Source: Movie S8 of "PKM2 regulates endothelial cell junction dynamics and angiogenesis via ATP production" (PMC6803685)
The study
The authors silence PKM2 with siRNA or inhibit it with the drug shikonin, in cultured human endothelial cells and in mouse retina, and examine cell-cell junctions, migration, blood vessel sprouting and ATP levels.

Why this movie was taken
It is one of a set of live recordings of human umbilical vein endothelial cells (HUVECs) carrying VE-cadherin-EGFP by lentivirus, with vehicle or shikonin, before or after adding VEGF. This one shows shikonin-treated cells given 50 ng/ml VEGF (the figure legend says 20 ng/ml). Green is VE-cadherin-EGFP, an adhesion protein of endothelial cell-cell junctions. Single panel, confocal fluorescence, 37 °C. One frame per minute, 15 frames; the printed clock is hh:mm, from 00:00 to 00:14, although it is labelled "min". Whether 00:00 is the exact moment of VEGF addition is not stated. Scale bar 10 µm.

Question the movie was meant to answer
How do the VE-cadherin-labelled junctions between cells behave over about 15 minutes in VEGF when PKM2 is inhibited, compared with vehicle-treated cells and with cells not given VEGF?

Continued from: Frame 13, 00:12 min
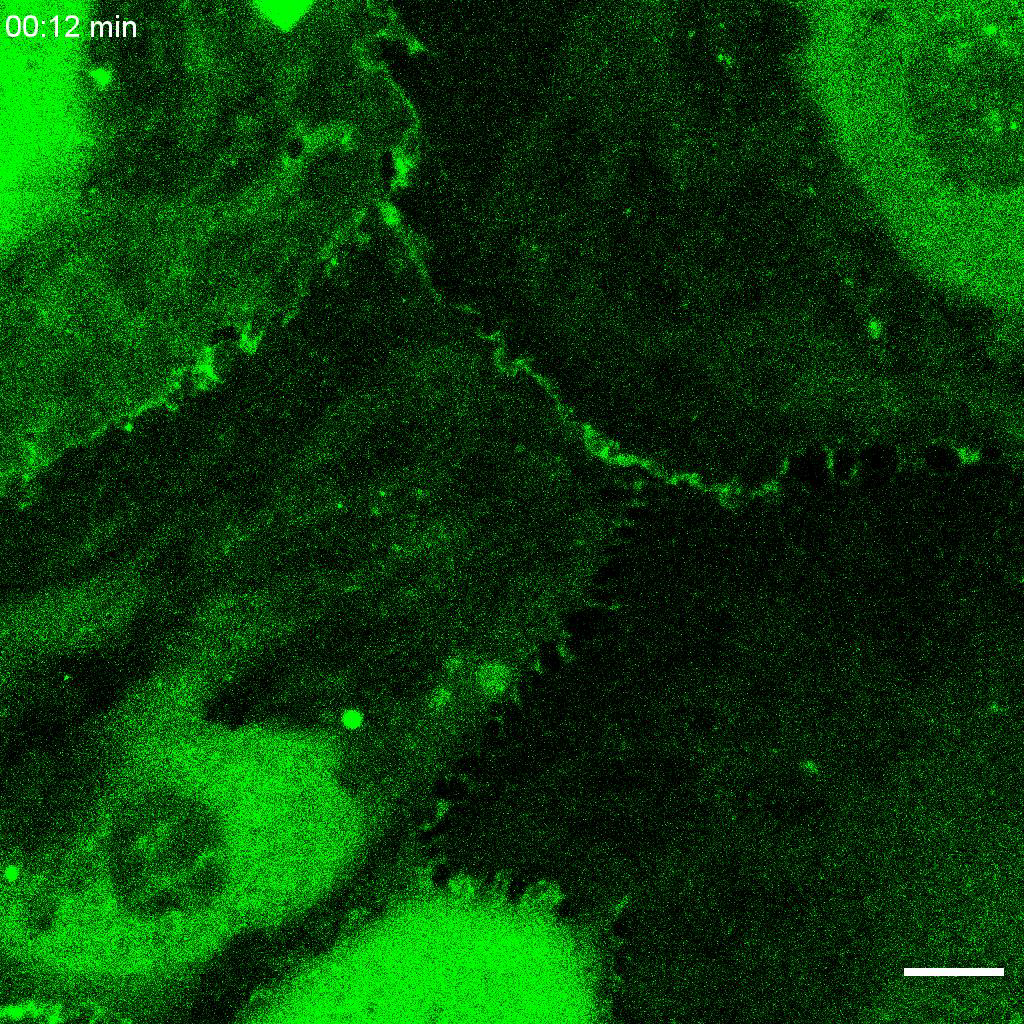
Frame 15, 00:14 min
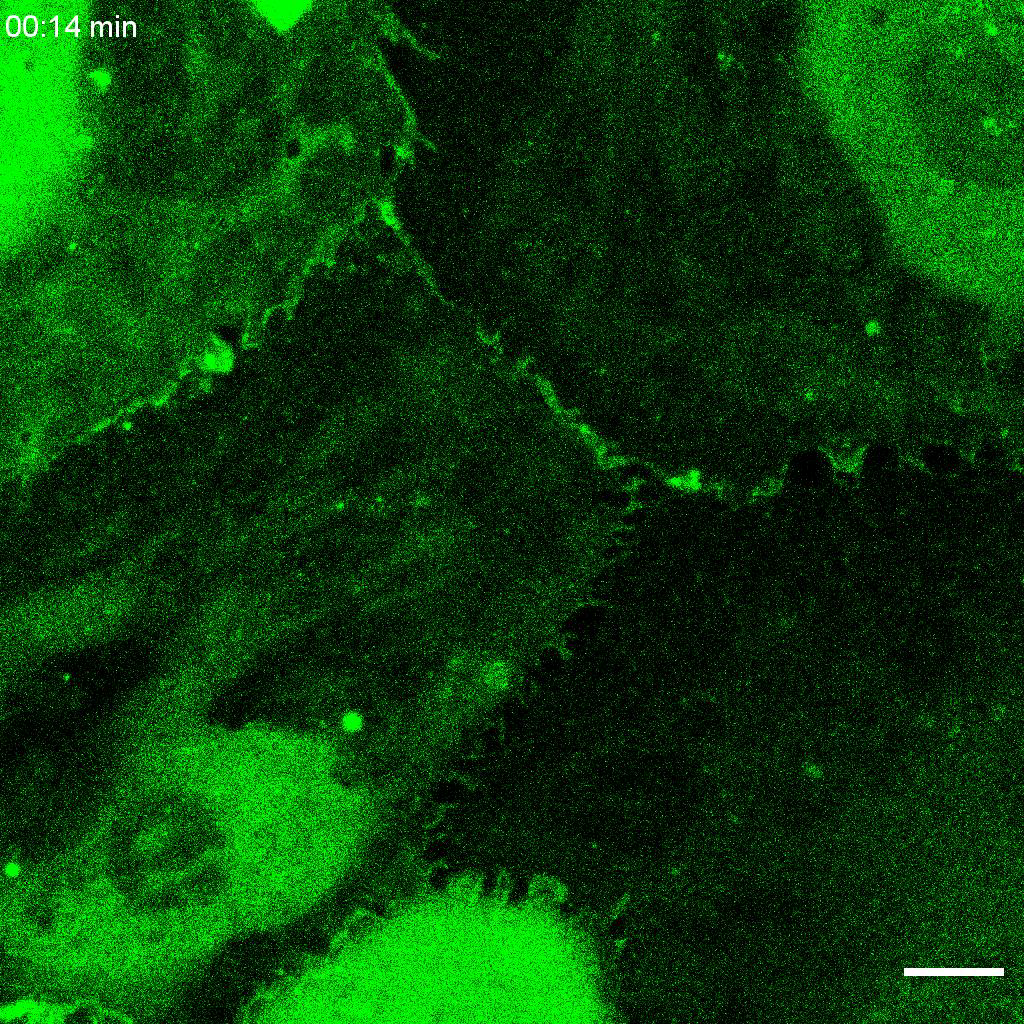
The cells end the movie still remodelling, gathering VE-cadherin at some contact points while other stretches break up. On the upper-left border the patches condense into one bright, rounded cluster by 14 min, and a scalloped line becomes clearer toward the corner. A small dark spot remains beside the cluster, so closure there was incomplete.

The seam with the upper-right cell is a continuous stepped line at 13 min, then splits into fragments with a clear break below the corner by 14 min. A new plaque forms farther down, near the meeting point with the lower-right cell, while the earlier one thins.

Between the right-hand cells the largest hole is nearly round, about 3.5 µm wide. Beside it, two thin strands that enclosed a narrow space at 13 min are replaced at 14 min by a triangular VE-cadherin plaque, which fills most of that space. A lamellipodium probably spread across and let VE-cadherin bind, as in gap closure described elsewhere [PMC7815704]. Tension around the remaining rims could keep the holes round.

Over 14 minutes, shikonin-treated junctions keep reorganising locally without the cells separating. This movie alone cannot show whether that is slower than in vehicle, or a response to VEGF.

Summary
Endothelial cells hold together through VE-cadherin, which binds across the border and links through catenins to actin. Forces and membrane protrusions reshape these contacts, while trafficking exchanges the protein.

In this shikonin-treated, VEGF-exposed group, the cells kept their neighbours for 14 minutes but rearranged their junctions throughout. On the seam between the central and upper-right cells, a zigzag at 0 min became a toothed line with plaques by 3 min, opened into arcs at 6 min, was nearly continuous at 10 min and fragmented by 14 min. On the upper-left border, VE-cadherin passed from clump to ring (3 min), strands (6 min) and compact cluster (14 min), while an adjacent dark space grew from about 1 to nearly 6 µm² by 8 min and mostly closed at 12 min. A space between the central, lower-right and bottom cells opened at 3 min and closed by about 10 min. Between the two right-hand cells, the largest space grew to about 9 µm², while a narrow one beside it was filled by a VE-cadherin plaque at 14 min. Actin-driven overlap, retraction and tension probably produced these changes, but actin was not labelled, and focus shifts may exaggerate some fading.

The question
The movie answers it partly. With PKM2 inhibited by shikonin and VEGF present, junctions were not static: plaques came and went within one to three minutes (0, 3 and 4 min), and some spaces opened and closed (3, 8 and 12 min) while the right-hand border stayed perforated (10 and 14 min). No cells separated.

The companion movies add one field per treatment. The same cells in shikonin without VEGF began with smoother lines and loosened over their own 14 minutes, so part of the irregularity may precede VEGF; the present movie shows more spaces. In vehicle with VEGF, a lamella-like sheet more than 10 µm across appeared, larger than any plaque here, and one gap grew to nearly 10 µm long. In that field, vehicle cells thus made broader overlaps but also larger individual gaps. Vehicle cells without VEGF also lost some junction continuity, so drift with time or imaging must be considered. One field each, with unequal brightness, cannot establish a rate or a treatment effect. None of the four measures ATP or PKM2, and matched measurements across many borders are needed; shikonin may also act on other targets.

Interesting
First, spaces between the right-hand cells form a row, irregular at 10 min (about 3–7 µm apart) and more even by 14 min (about 5–7 µm), partly because one was filled. Tension between surviving adhesions could set the spacing. The largest is far dimmer than either cell, so a real opening is likely but not certain. A membrane dye, a tracer that marks leaks, and myosin inhibition would test this.

Second, the central cell's borders differ: a mostly continuous seam faces the upper-right cell, while fingers and notches persist toward the lower-right cell. The neighbour's low reporter level is unlikely to be the whole cause, because the same border showed a clearer VE-cadherin line earlier in shikonin alone. Local tension could contribute. The difference is clear, its cause unknown. Staining total VE-cadherin, imaging actin and vinculin, and laser-cutting junctions would separate these.

Third, VE-cadherin repeatedly gathers on one stretch of the upper-left border, beside a space that opens and then mostly closes. In other endothelial work, local loss of VE-cadherin triggers lamellipodia that form plaques and reseal gaps [PMC7815704]; such a cycle could occur here, or these could be separate assemblies. Confidence is moderate to low. Photoconvertible VE-cadherin with actin imaging, and Arp2/3 inhibition, could distinguish them.

